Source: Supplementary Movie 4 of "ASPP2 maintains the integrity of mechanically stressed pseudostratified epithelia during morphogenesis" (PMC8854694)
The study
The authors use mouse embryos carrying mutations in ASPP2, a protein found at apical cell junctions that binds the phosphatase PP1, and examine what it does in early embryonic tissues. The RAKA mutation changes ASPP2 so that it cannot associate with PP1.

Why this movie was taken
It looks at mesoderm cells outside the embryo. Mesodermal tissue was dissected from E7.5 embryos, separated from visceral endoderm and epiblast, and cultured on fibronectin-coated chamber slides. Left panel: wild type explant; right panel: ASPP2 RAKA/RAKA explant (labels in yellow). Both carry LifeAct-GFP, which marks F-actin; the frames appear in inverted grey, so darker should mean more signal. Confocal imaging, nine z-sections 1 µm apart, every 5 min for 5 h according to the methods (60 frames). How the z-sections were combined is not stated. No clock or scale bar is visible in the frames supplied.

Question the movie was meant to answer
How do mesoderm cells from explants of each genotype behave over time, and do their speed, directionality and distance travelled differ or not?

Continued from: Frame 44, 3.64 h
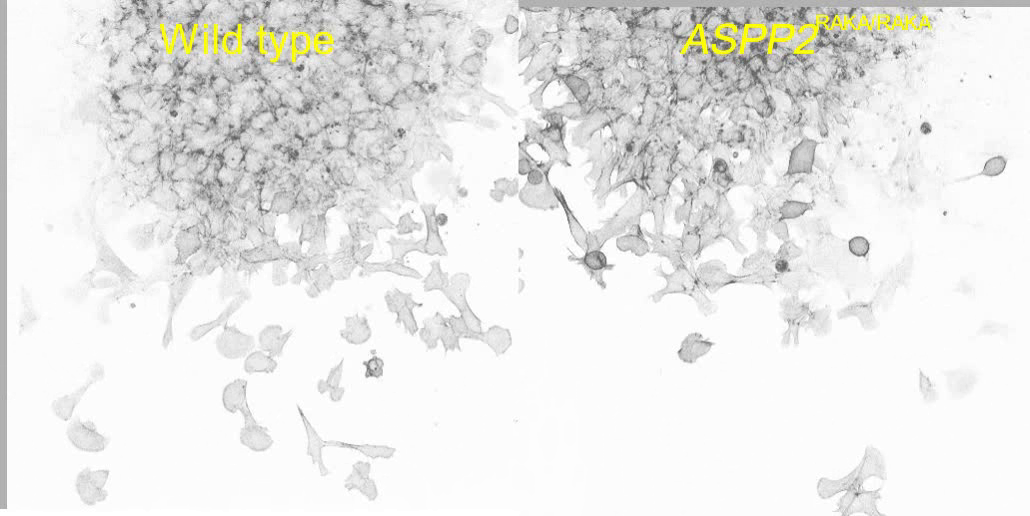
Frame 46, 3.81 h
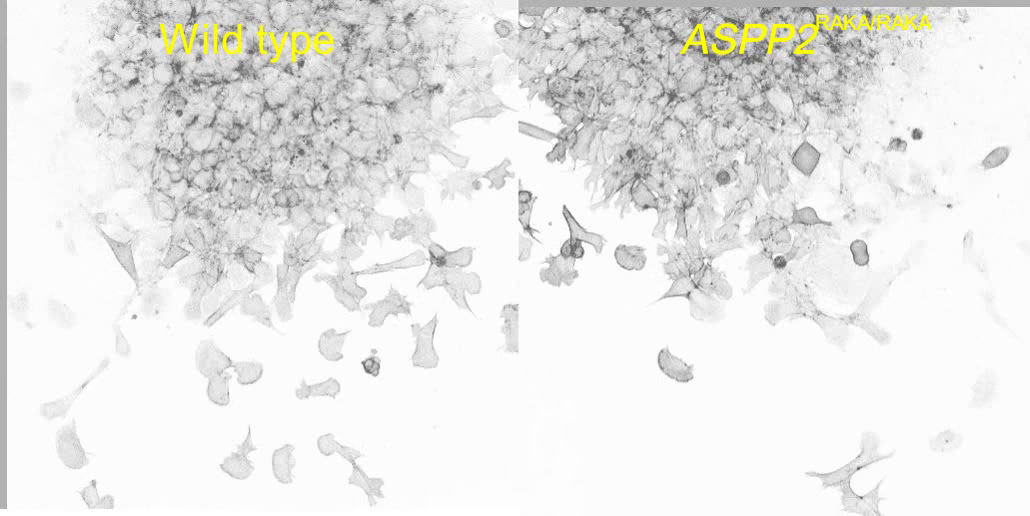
RAKA divisions finish while contacts in both genotypes are pulled apart. The rounded mutant cell in the spindle pair gives two small, F-actin-rich round bodies by 3.73 h, which sit side by side at 3.81 h between a forked neighbour and a ruffled fan. This favours mitosis over simple recoil, although the crowding obscures cleavage itself. The isolated RAKA sphere stays undivided until 3.73 h, then pinches at its equator, so it too is in cytokinesis.

In the wild type, the Y-shaped chain breaks within about 5 minutes, and a freed member becomes a crescent, while a nearby linked pair also separates. Stretched links can thus give way and let single fronts re-form. Other wild-type cells meet in a rosette around an F-actin-rich centre, with margins facing away from each other, matching the earlier RAKA rosette.

The ragged RAKA outlier regains a crescent shape by 3.73 h and heads sideways and outward, so its loss of polarity was temporary. The wild-type blebbing cluster remains stationary.

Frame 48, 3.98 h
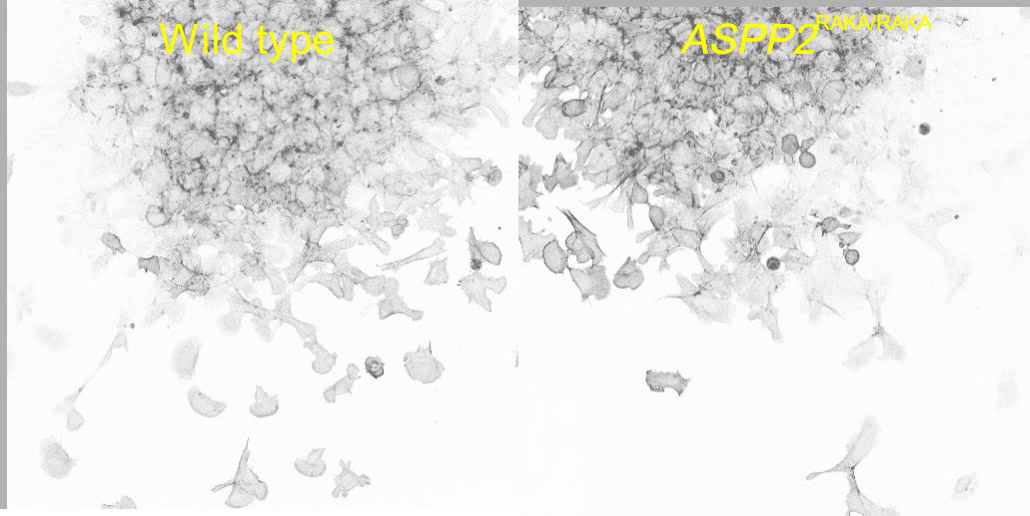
RAKA cells go through a cluster of divisions while wild-type cells disperse from a shared contact. The round bodies beside the forked mutant cell flatten within about 5 minutes into mirror-image fans, then part, which confirms them as daughters. The pinched sphere has separated into two by 3.90 h. By then an oval outlier and apparently a cell that kept short processes have also given pairs, while a diamond-shaped cell rounds and yields a pair by 3.98 h. Some cells therefore divide before fully withdrawing their processes. The many mutant divisions may be coincidence, and mitotic pauses could still distort average speed. Two small, dense RAKA spheres remain undivided, so death or prolonged arrest is possible.

In the wild type, a touching trio breaks up stepwise, leaving three separate crescents, and the stretched linked pair also separates. Two neighbouring crescents instead collide and become a spiky, forked pair, losing their smooth fronts. The mutant leader's crescent flattens into a ragged, lobed form with little advance and no contact, so its polarity is again unstable.

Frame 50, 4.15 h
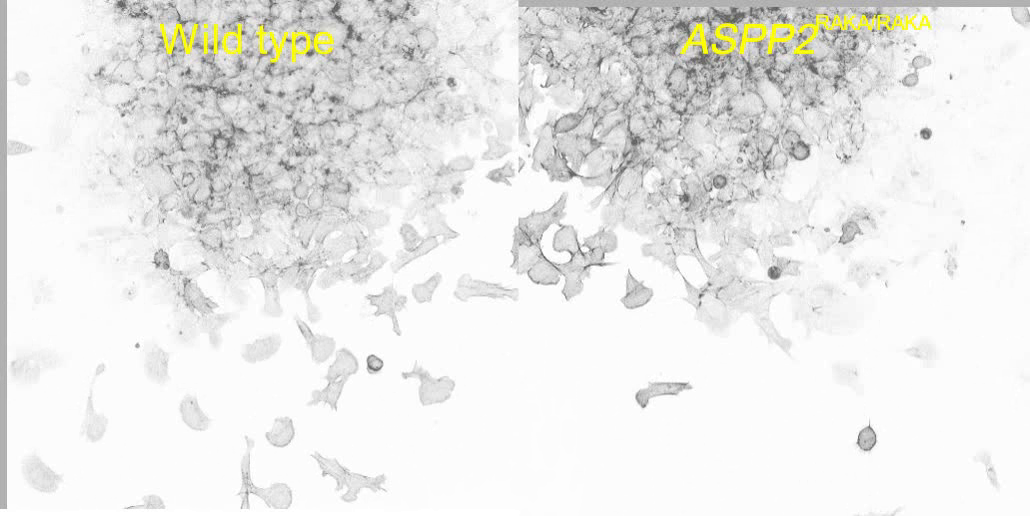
Contacts give way and rears release in both genotypes, while some freed cells form fronts and others round up. In the mutant, the forked outlying pair breaks apart within about 5 minutes: one partner moves toward the edge of view and the other becomes an F-actin-rich sphere with a few short spikes by 4.15 h. This could be mitotic entry or recoil after lost adhesion; cleavage would decide. A RAKA cell near the margin brushes a neighbour, then heads outward as a fan with a pointed tail. Its neighbours stay linked around a gap, with F-actin along concave edges, probably under myosin tension. The untouched RAKA leader narrows into a bent rod and gains almost no ground.

In the wild type, a long-tailed cell shortens its tail toward its body, and a crescent keeps advancing outward. Two others touch by 4.07 h and become a stretched, spiky pair, again losing their smooth fronts. The wild-type blebbing body is now rounder but stationary. Neither genotype moves distinctively.

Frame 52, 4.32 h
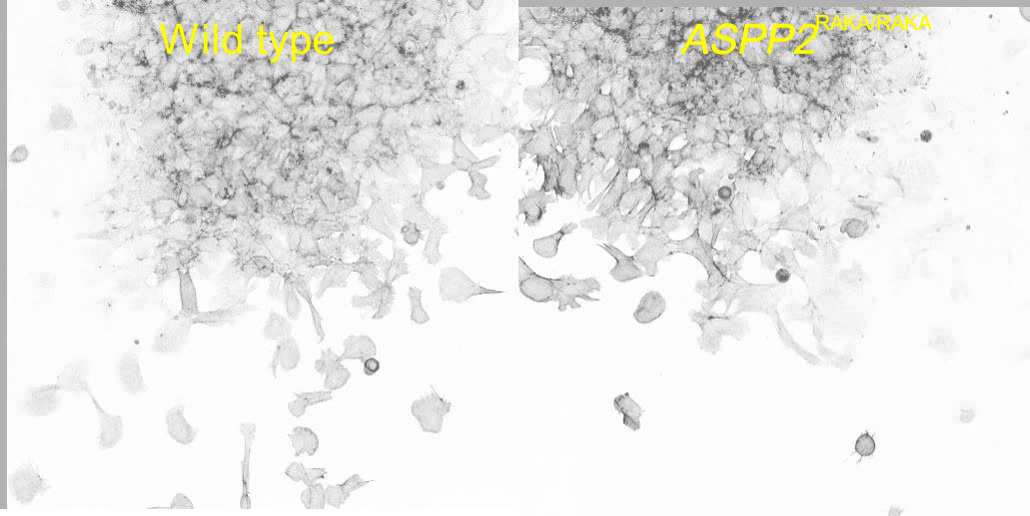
Tension is now breaking up linked cells in both genotypes. In the mutant, the cells around the gap lose their concave F-actin links: one is free by 4.24 h, and by 4.32 h another has come away with a tapering tail, leaving a spiky group still joined. The contacts I read as under tension do therefore give way. The nearby RAKA fan shortens its tail while advancing outward and becomes a smooth oval, consistent with rear release.

In the wild type, the stretched, spiky pair is first drawn into a thin, forked chain, then parts into smaller bodies, and another linked group sheds a cell the same way. A spindle-shaped wild-type cell resolves into one broad end and a narrow tail, and a fan with a spiky rear moves outward.

The untouched RAKA leader pulls its rod in to a dense, ruffled body, so repolarisation or early mitosis are both possible. The spiked RAKA sphere remains round and undivided with retraction fibres, which favours mitosis over brief recoil.

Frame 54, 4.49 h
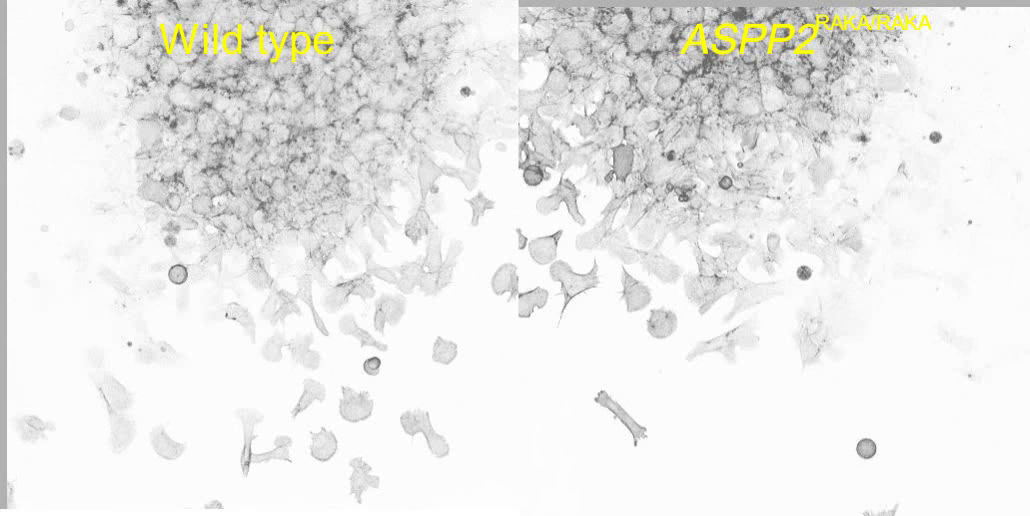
Cells of both genotypes are withdrawing long attachments, some to crawl on and others to round up. In the wild type, a stretched marginal cell narrows into a spindle by 4.41 h and appears as an F-actin-rich sphere by 4.49 h. The RAKA spindle followed the same path before dividing, so mitotic entry is likely here, though cleavage has not been seen.

The RAKA leader draws out again into a rod, with an F-actin-rich knob at each end and no obvious broad front. This makes early mitosis unlikely and suggests that opposing ends are pulling without a winner. An isolated wild-type fan likewise becomes two-lobed and gains little ground. The spiked RAKA sphere sheds its retraction fibres and stays undivided, consistent with continued mitosis.

Near the mutant margin, a linked pair separates by 4.41 h; one partner becomes star-shaped, then regains a broad lobe while trailing taut, F-actin-lined processes. Two tailed RAKA cells shorten their rears. Differences in speed remain unmeasured.

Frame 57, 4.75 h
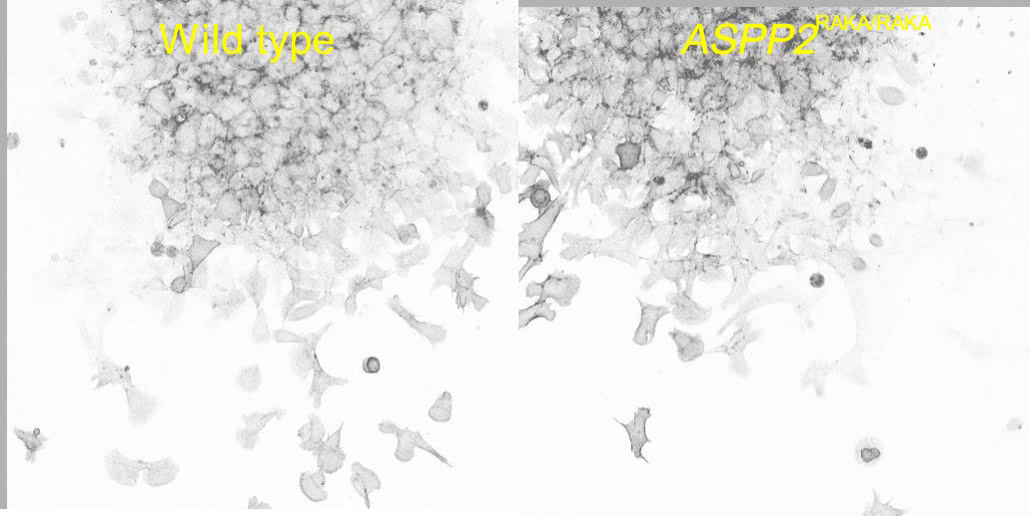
Mitosis completes in both genotypes. The marginal wild-type sphere cleaves by 4.58 h into two round daughters that are ruffling by 4.66 h; by 4.75 h only one is still compact, and the other has probably flattened among its neighbours, one of them an F-actin-rich polygonal cell that was already beside the pair. The isolated RAKA sphere also cleaves by 4.58 h, showing that its earlier spikes were retraction fibres of mitotic rounding. Its two round daughters, briefly linked by a narrow bridge, draw close together, then sit over a pale, thin margin, so at least one has probably regripped fibronectin.

The star-shaped RAKA cell meets a marginal neighbour by 4.58 h, and the contact reshapes into lobes before a fan and a taut, stretched cell separate, another example of contact-driven repolarisation. The wild type repeats this in a simpler form: two pale crescents, separate at 4.49 h, meet by 4.58 h, stay joined at their rears, and by 4.75 h their broad margins are turning away from each other.

The untouched RAKA leader shortens into an angular, spiky body without a stable front and gains little ground. A two-lobed wild-type cell resolves into a broad body with a long tail. Polarity remains unstable in both genotypes.

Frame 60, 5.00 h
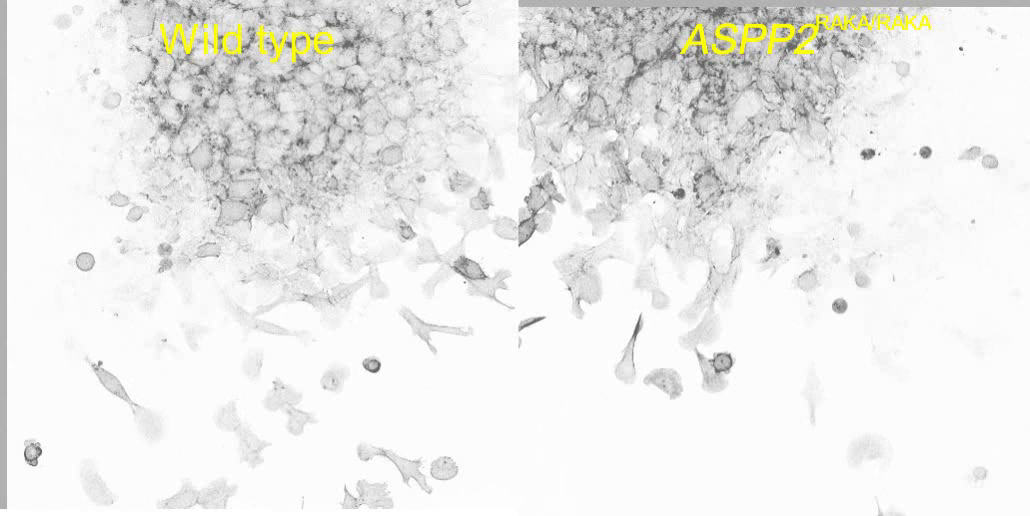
Cells settle some of their earlier contests between fronts as the recording ends. The untouched RAKA leader draws out by 4.83 h, broadens at its explant-facing end as its other end tapers, and by 5.00 h is a crescent that has advanced back toward the explant. Its long stall was therefore temporary, and it regains polarity without contact. Another RAKA cell concentrates F-actin in a tapering rear and crawls outward as a fan. The two wild-type crescents let go of each other by 4.83 h and move apart, while a wild-type spindle and fan stay joined by a taut link.

Proliferation continues in both genotypes. An F-actin-rich polygonal RAKA cell gives two round bodies by 4.83 h, and a similar wild-type cell apparently does so by 4.92 h, so crowded cells can divide without first becoming isolated spheres. A RAKA spindle and a wild-type cell each round up, probably entering mitosis. The isolated RAKA daughters spread as one circular sheet by 4.83 h, then as one crescent, with no boundary visible: they may have fused back after a failed cytokinesis, or overlap, because flat cells are blurred there. A wild-type cell contracts into a lobed, F-actin-rich cluster, probably blebbing and dying.

Cells of both genotypes thus crawl, turn, separate and repolarise, with no obvious RAKA motility defect.

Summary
Mesoderm cells on fibronectin crawl by keeping one broad, probably actin-driven front while the rear retracts, and they disperse by repeatedly losing and rebuilding that polarity. At 0.00 h both explants have spread, with dense F-actin inside, flattened margins and a few detached cells. By 0.68 h both shed fan-shaped cells, and by 2.03 h crescents lie beyond both margins. Encounters dissolve fronts: cells stretch into chains or rosettes, then part facing away from one another (wild type 2.20–2.37 h, RAKA 2.71–2.80 h). Fronts also split or turn without contact, and by 3.22 h outliers of both genotypes head back toward their explants. Division interrupts crawling in both: a wild-type sphere gives a round pair at 1.27 h and an isolated RAKA sphere by 1.36 h, RAKA divisions cluster near 3.98 h, and a wild-type and a RAKA sphere both cleave by 4.58 h. By 5.00 h a long-stalled RAKA leader is a crescent again, so its loss of polarity was temporary.

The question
Largely: no difference is detectable here. Cells of both genotypes detach, polarise, crawl, turn, collide, separate and divide, so mesoderm motility does not obviously require ASPP2-PP1 binding. Following isolated, unrounded cells for at least 25 minutes (18 wild-type and 12 RAKA tracks) gives about 0.4 cell diameters per 5 minutes in each, assuming equal scale in the two panels, with overlapping ranges, similar net distance over 25 minutes, and path straightness of 0.75 and 0.68. A slowing by about a third would probably have shown; a modest one could be missed. The tracks come from one explant per genotype and favour cells that stay alone. Cells leave view, and the outer side of the RAKA explant is out of focus from about 2.5 h. Settling it needs tracks from several embryos, excluding mitosis. Flat fibronectin also cannot test movement within the embryo.

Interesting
Colliding cells of both genotypes lose their fronts, tense their shared contact and often separate facing apart (2.20–2.80 h; two wild-type crescents at 4.58–4.83 h). This suggests contact inhibition of locomotion, yet in mouse embryos most colliding mesoderm pairs stayed in contact (PMC6450669), so open fibronectin may reveal it, or opposed traction may simply break contacts. Confidence is high for the separations, low for the mechanism or equal strength. Test: compare turning angles after collision with those of free cells, and perturb cadherin or Rho kinase.

Untouched cells also reverse or stall, including the RAKA leader between 3.98 and 5.00 h. Polarity may be intrinsically unstable without tissue cues. I am confident of the reversals, not the cause. Test: track single cells on fibronectin lines or gradients with a Rac reporter.

Rounded cells of both genotypes cleave, and RAKA daughters can respread within about 10 minutes, while small, dense bodies persist undivided in both and two wild-type cells collapse into lobed clusters. One RAKA pair respreads by 4.83 h as a single sheet, perhaps after failed cytokinesis. Mitosis and possible death may therefore bias tracks and cell yield. Confidence is high for division, low for death, fusion or any genotype difference. Test: add a histone reporter and caspase dye, then count events per cell-hour.

